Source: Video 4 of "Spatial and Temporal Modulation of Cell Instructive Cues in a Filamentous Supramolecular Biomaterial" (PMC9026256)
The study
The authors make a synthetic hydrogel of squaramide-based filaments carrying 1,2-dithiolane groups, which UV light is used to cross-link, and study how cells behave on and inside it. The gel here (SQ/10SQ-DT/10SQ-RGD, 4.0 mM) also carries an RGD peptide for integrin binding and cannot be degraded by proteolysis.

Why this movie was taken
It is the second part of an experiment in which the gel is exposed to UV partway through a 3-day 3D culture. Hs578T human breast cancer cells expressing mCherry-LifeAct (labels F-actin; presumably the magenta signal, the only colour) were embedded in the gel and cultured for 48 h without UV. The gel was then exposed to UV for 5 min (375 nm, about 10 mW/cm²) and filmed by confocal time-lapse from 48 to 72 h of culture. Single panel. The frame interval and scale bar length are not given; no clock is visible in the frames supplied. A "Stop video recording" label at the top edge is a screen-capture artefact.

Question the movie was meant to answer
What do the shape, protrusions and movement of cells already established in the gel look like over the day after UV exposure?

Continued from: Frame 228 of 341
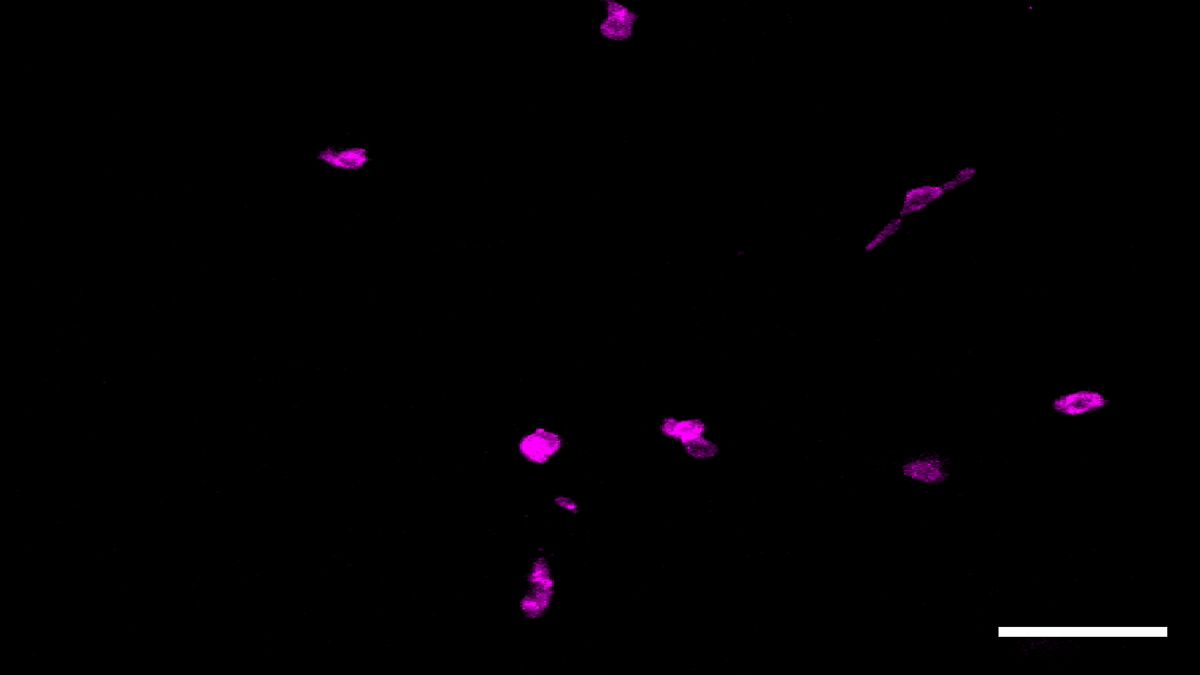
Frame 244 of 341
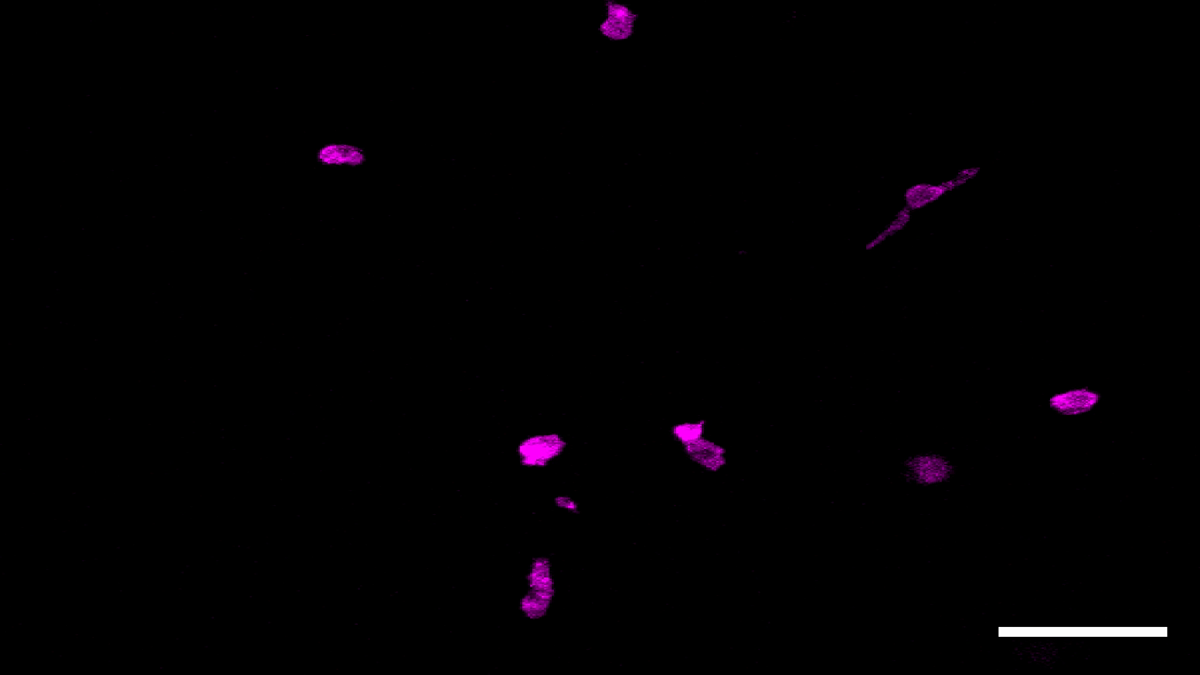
The two-lobed cell shifts its balance between lobes. The active, F-actin-rich lobe draws in its outward bulge and becomes steadily more compact, while the dim lobe, quiet until now, enlarges and lengthens away from it, mostly late, ending broad and angular. The reciprocal change fits a single cell whose actomyosin contraction in one lobe squeezes cytoplasm through a narrow waist into the other, although spreading of the dim lobe into the optical section would look similar.

The round cell leaves its rounded state without dividing, so division looks less likely. It stretches into an oval with a small foot at one end and a corner at the other, probably trying new grips, but its body hardly travels.

The solitary cell gathers F-actin in its outward foot, then its body fills in and shifts slightly that way. The stalked cell keeps its central swelling between anchored tips; the elongated and re-entering cells barely move.

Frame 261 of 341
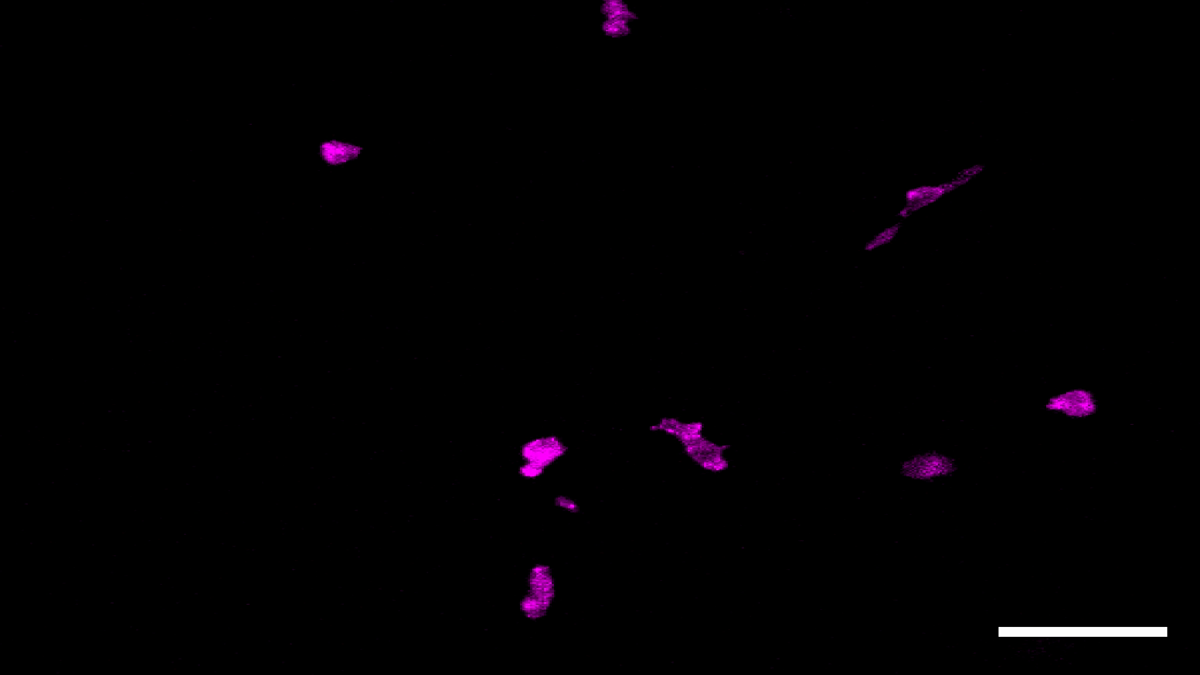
The round cell tries a new direction. Its foot first withdraws and the cell draws into an angular wedge, then only at the end of the interval a necked, LifeAct-rich lobe emerges on the side facing the elongated cell, roughly opposite its earlier steps. The body stays put, so this is repolarisation without travel; pressure-driven squeezing through a gap, with actin assembling in the lobe, is plausible.

In the two-lobed cell, the compact lobe relaxes its dense F-actin. It sends out a short-lived frayed process on one side, then a long ragged one away from the dim lobe, while the waist broadens and LifeAct evens out, so the cell now reads as one continuous body. The dim lobe keeps its size, so simple volume exchange does not explain the spreading.

The stalked cell's swelling flattens as a second one moves down a process toward its fixed tip, leaving a barely detectable thread; cytoplasm is probably being redistributed. The elongated cell's near end extends slightly, then retracts. The re-entering cell pinches at its waist and backs slightly toward the edge.

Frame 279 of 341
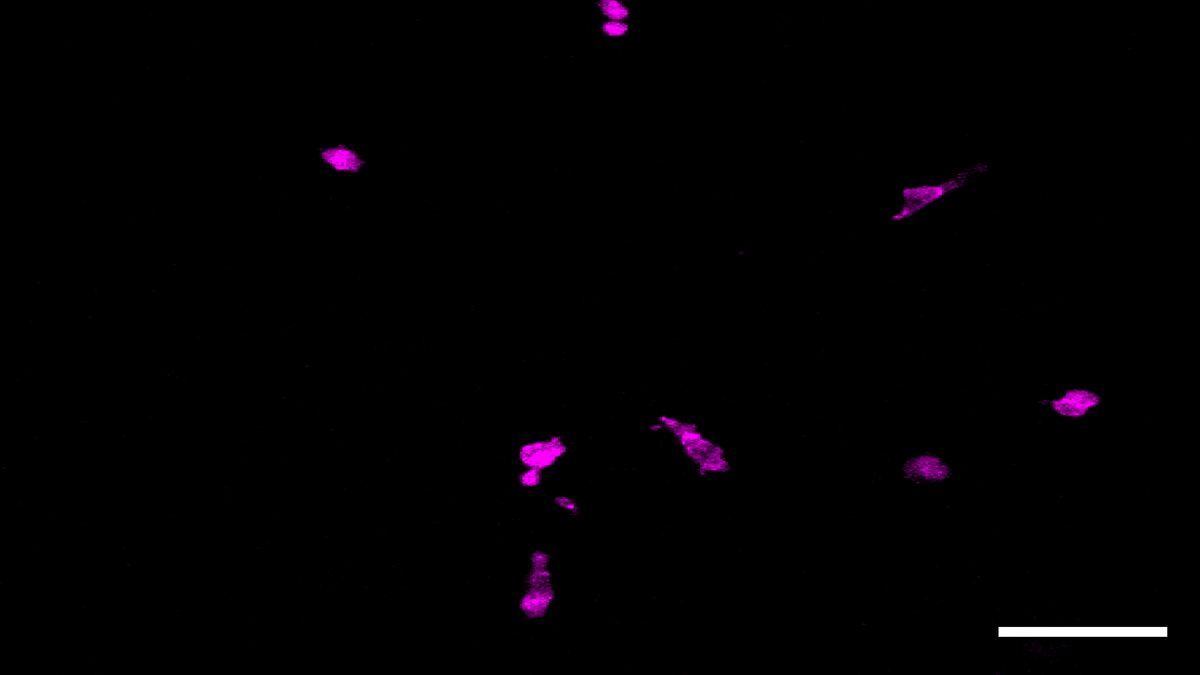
The stalked cell loses one of its long-held anchors. The second swelling first merges back toward the cell centre, then the whole process on that side snaps back mid-interval, within about 5 min if the frames evenly span the day. F-actin concentrates at the new, blunt end before a short point regrows there. Such a fast recoil fits tension pulling an adhesion or filament attachment loose, while the opposite thin process still holds.

The round cell's lobe moves out toward the elongated cell and rounds into a bulb as its neck narrows. The body has not followed, so for now this is a protrusion without travel, perhaps with the bulk held behind a tight gap. The elongated cell extends a narrow near end toward it as that part dims; nothing shows signalling between them.

The re-entering cell's waist pinches until it becomes two smooth, LifeAct-dense ovals with a dimmer gap between them. Cytokinesis is possible without full rounding, since breast cancer cells in collagen can divide while elongated (PMC4872764). One cell constricted at a tight gap, or a condensing, dying cell, would also fit; no DNA marker can decide. The solitary cell pushes out a brief foot, then compacts.

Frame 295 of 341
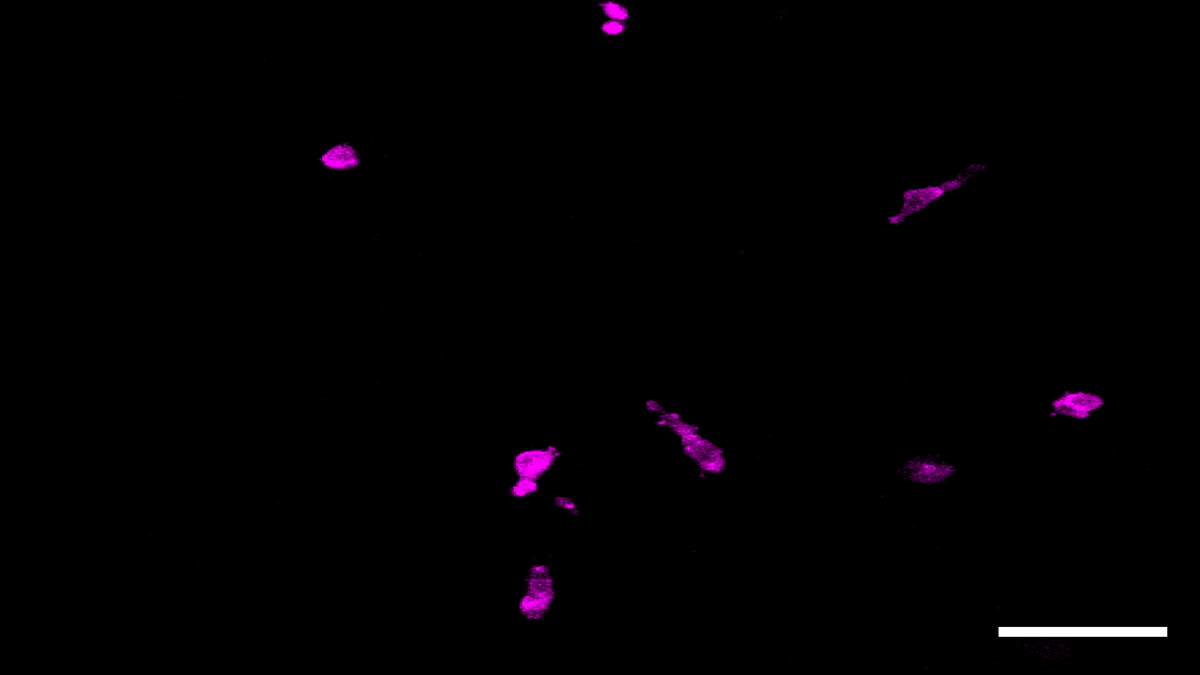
The round cell takes a step in its new direction. Its body moves by about a third of its diameter toward the lobe as the neck widens, and the lobe itself then shifts forward as the neck pinches again. On the opposite side the cell narrows to a small frayed tuft. This repeats its earlier sequence of reach, then squeeze through, probably with contraction driving the bulk past a tight gap.

The elongated cell quickly withdraws the end facing the round cell and caps it briefly with F-actin, then holds still; no contact between them is visible.

In the two-lobed cell, presumed single, the broad, hooked front collapses late into a slender, beaded process reaching further out, while the body stays put. The stalked cell regrows a short foot at its recoiled end. The re-entering cell's two parts stay apart but shrink and become denser in LifeAct, together covering less area than the cell did before it pinched. That fits two poorly spread daughters or a condensing, dying cell about equally.

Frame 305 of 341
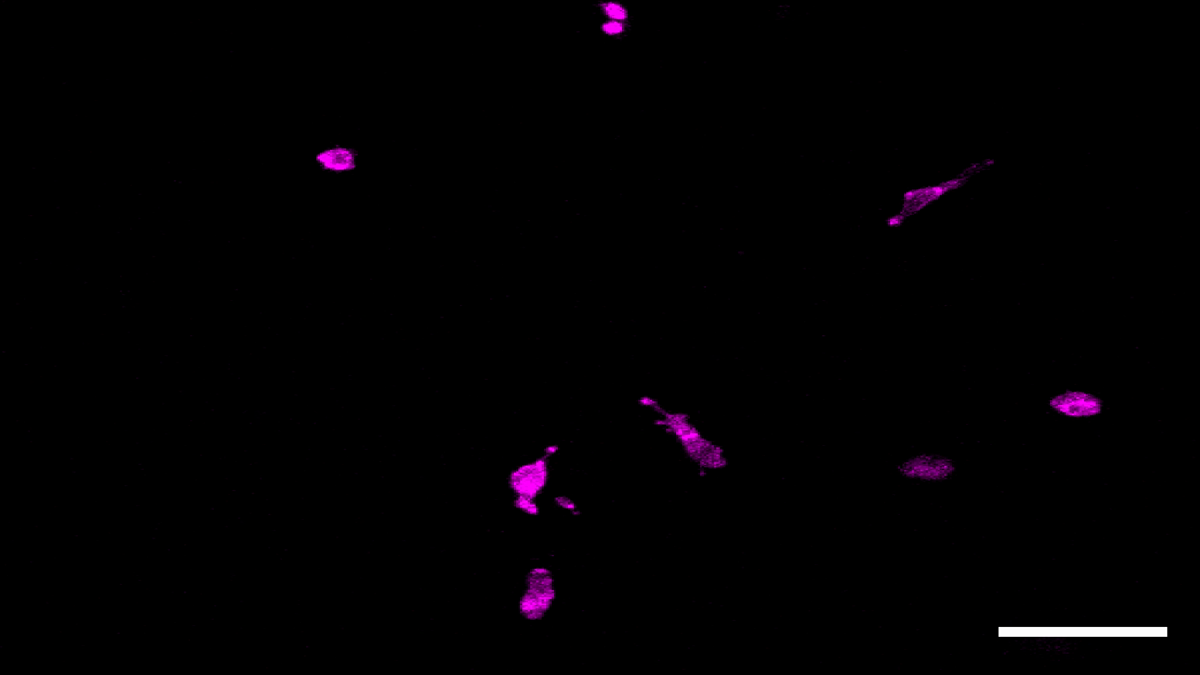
The round cell carries on its step toward the elongated cell, now as a steady glide rather than a jump. Its body advances by about half its diameter while the leading lobe moves ahead, flattens into a foot and then turns toward the small actin-rich piece, narrowing as the body closes on it. Contraction is probably feeding cytoplasm forward through a gap while the front regrips or steers around resistance. The rear tuft stays exactly where it was and becomes an F-actin-rich bead on a lengthening thread, so this end is a held attachment paying out a retraction fibre, as in the earlier steps. The small piece does not move, and the elongated cell holds still without contact.

The presumed single cell condenses F-actin at the tip of its thin process, but its body does not follow. The stalked cell concentrates F-actin in its regrown foot, probably a renewed grip, and its opposite process lengthens slightly. The re-entering cell's two parts remain compact and separate, leaving cytokinesis undecided.

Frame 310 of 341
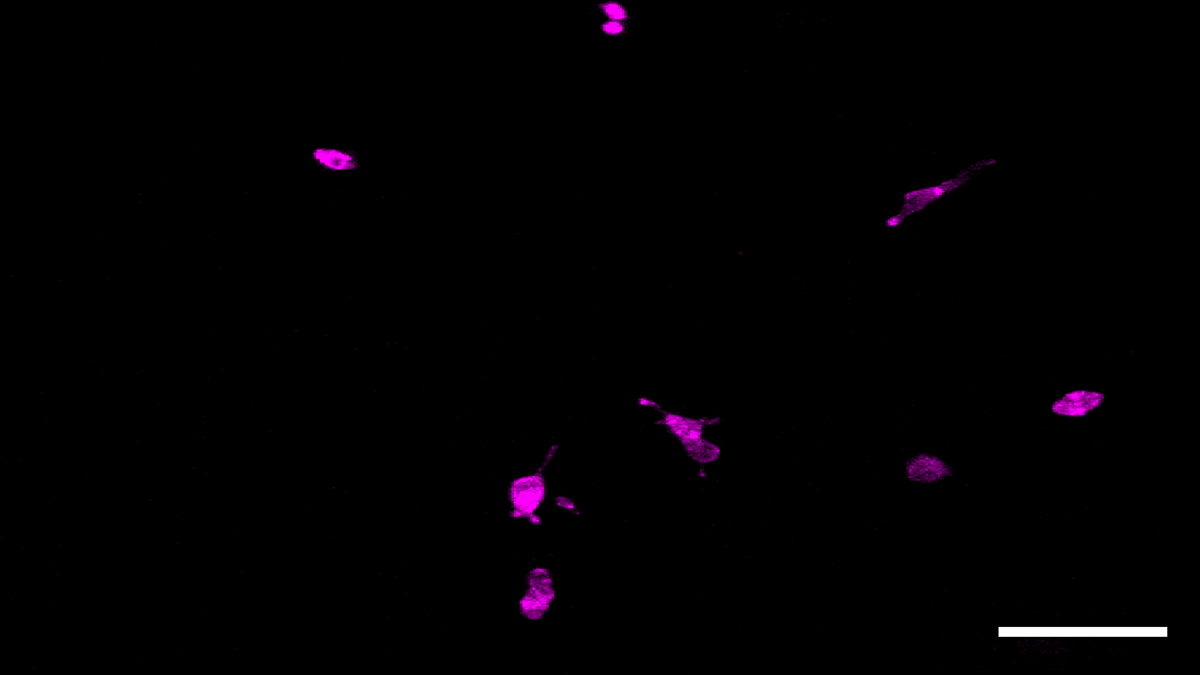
The round cell finishes its step by drawing its bulk into the leading lobe. The neck widens first, then the body moves about a third to half of its diameter forward and absorbs most of the lobe, rounding up behind two small feet that are probably its current grips. The front itself gains little, so this phase is mainly body catch-up, as in its earlier second step. The rear thread lengthens as its far end stays put, and the terminal bead loses its F-actin, probably as that attachment is dismantled or its contents drain back; a retraction fibre is left.

The presumed single cell keeps its thin anchored process but opens a new front from its side, late in the interval: a pointed protrusion that quickly extends into ragged fingers. Its dimmer lobe rounds up without moving, so this is probing rather than travel.

The elongated cell narrows slightly at its waist without advancing, and the re-entering cell's two parts are unchanged.

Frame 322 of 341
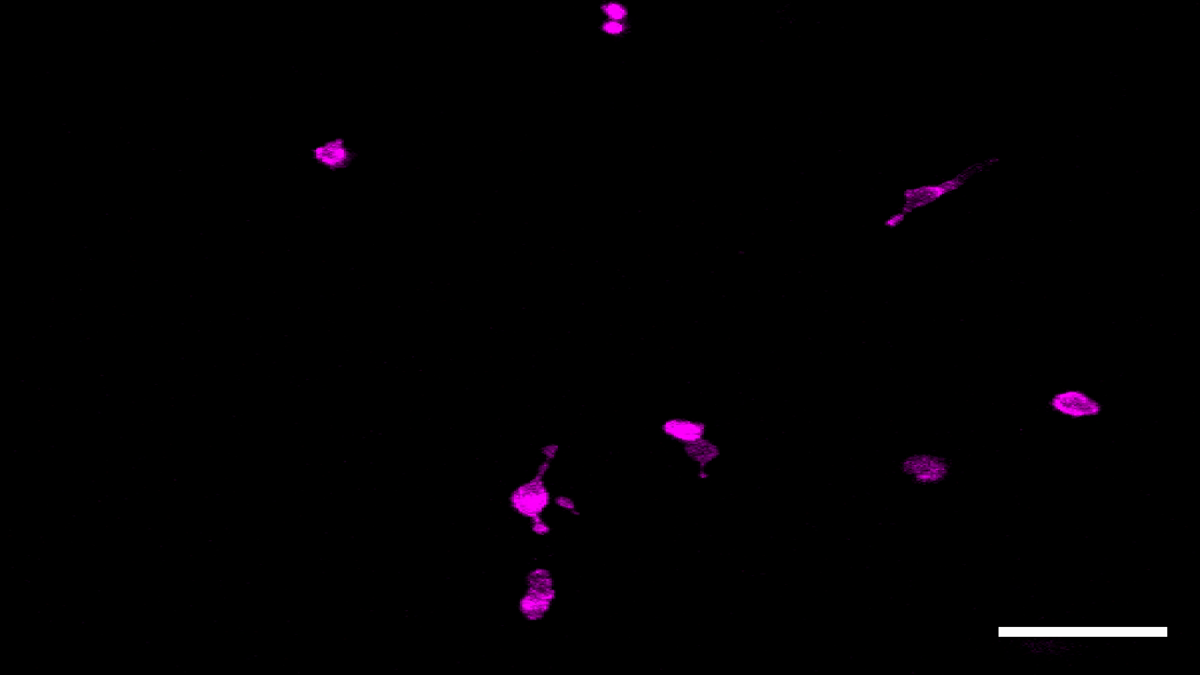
The round cell stops travelling and becomes bipolar around a stationary, compact body. It first withdraws one of its two small feet, then pushes the other out into a necked lobe, still directed between the small piece and the elongated cell. At its rear, the thread, nearly undetectable early on, thickens with LifeAct and ends in a widened tip at the old anchor site. I was therefore wrong to treat it as a spent retraction fibre: it stayed continuous with the cell, and actin and cytoplasm have probably re-entered it along a retained attachment.

The active lobe of the two-lobed cell shortens its thin process, then abruptly loses it along with its side fingers as it condenses into a dense, F-actin-rich mass. Cortical contraction after loss of grip would fit. The dim lobe neither swells nor brightens, so little of that contraction seems to push cytoplasm through the waist. It keeps its own thin, beaded thread on the opposite side, which probably still anchors that end.

The solitary cell shortens into a knobbly, compact body; the elongated cell and the re-entering cell's two parts hardly change.

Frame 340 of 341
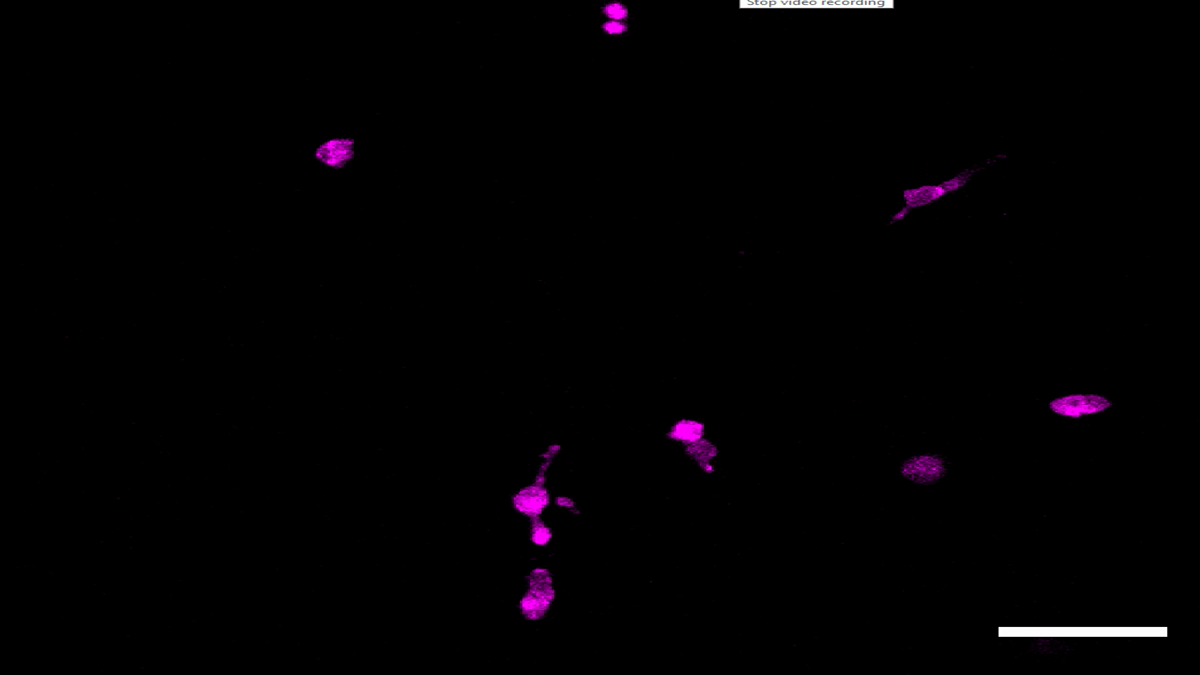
The round cell begins another squeeze in the same direction, but its body has not followed. Its leading lobe swells steadily into a dense, LifeAct-rich bulb and advances as the neck lengthens, while the body stays put, shrinks slightly and dims. Contraction has probably pushed cytoplasm through the neck as actin assembles in the bulb; in earlier steps, this kind of loading came before body catch-up. The rear process keeps its reach but its widened tip narrows, so that attachment still holds.

The active lobe of the two-lobed cell shortens further into a blunt, F-actin-rich mass. The dim lobe keeps its thin beaded process until late, then pulls it in to a short point, so it is not inert. The stalked cell's regrown foot thins and loses its bright F-actin, probably as grip weakens.

The elongated cell and the re-entering cell's two parts barely change. A day after UV, cells still remodel and take short steps. Two cells in this same field travelled several body diameters in the 24 h before UV, and none does so here, which fits a harder-to-rearrange gel; without a parallel unexposed culture, age and UV damage remain alternatives.

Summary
Hs578T cells in this gel can grip RGD through integrins but cannot digest a path, so they must squeeze through gaps or displace filaments. The LifeAct signal shows them remodelling throughout. The first 29 frames repeat one image; spreading 48–72 h evenly over the rest, the elongated cell leaves the round cell and sheds actin-rich remnants by about 56 h (frame 131), then largely settles. The round cell polarises near 57.5 h (frame 152) and takes two steps by about 61 h (frame 196). It rounds up by about 63 h (frame 228), reverses from about 66 h (frame 261) and returns almost to its starting place by 70–72 h. Each step runs as lobe, neck, then body catch-up, probably driven by actomyosin contraction and actin assembly. The stalked cell stretches into an anchored spindle and loses one anchor near 66.6 h (frames 269–270). The two-lobed object, one compact cell before UV, keeps reshaping its active lobe without travelling. The two cells furthest from the forked cell's edge, on the side opposite the round cell, mostly stay put.

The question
The movie answers the descriptive question partly. After UV, established cells range from compact (frame 228) to spindle-shaped with thin anchored processes (frames 228, 295, 340). They make lobes, fingers and actin-rich feet, and retract them repeatedly. Travel is slow, stepwise and reversible: the round cell moves about one and a half body diameters away by frame 204 and is back by frame 340, while several cells scarcely move. UV therefore did not abolish protrusion or short movement. The authors' recording of this same field before UV (24–48 h) gives a comparison: there one cell travelled about eight diameters and another about three, though others stayed as local as here. Fewer long journeys after UV fits a gel that yields less, but the far-travelling cell had already stopped before UV, and culture age or UV damage could contribute. Few cells, one optical view, no stated frame interval and no parallel unexposed culture limit the conclusion.

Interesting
The round cell steps out to within about half a diameter of where it sat for hours before UV, then returns; its final bulb enters the space first occupied by the elongated cell's neck (frames 1, 204, 340). Cells may reuse channels left by plastic filament displacement; breast cancer cells leave lasting channels in other highly plastic gels (PMC6175826). I am confident of the retraced path, but not of a channel. Labelled filaments or embedded beads would show whether a path persists.

The round cell's rear thread keeps its anchor, then refills with LifeAct (frames 295, 305, 322, 340). Retained processes may be reusable attachments rather than waste. I am fairly confident of continuity, less so of function. A membrane label, an adhesion marker such as paxillin, and laser cutting of the thread would test this.

The re-entering cell pinches at about 66–67 h into two dense, compact parts that stay in place to the end (frames 261, 279, 295, 340). This could be division in a non-degradable gel, with daughters failing to spread, but the parts together shrink by about a quarter, so condensation of a dying cell, or one constricted cell, is as likely. A nuclear label, a death marker and z-stacks would decide.

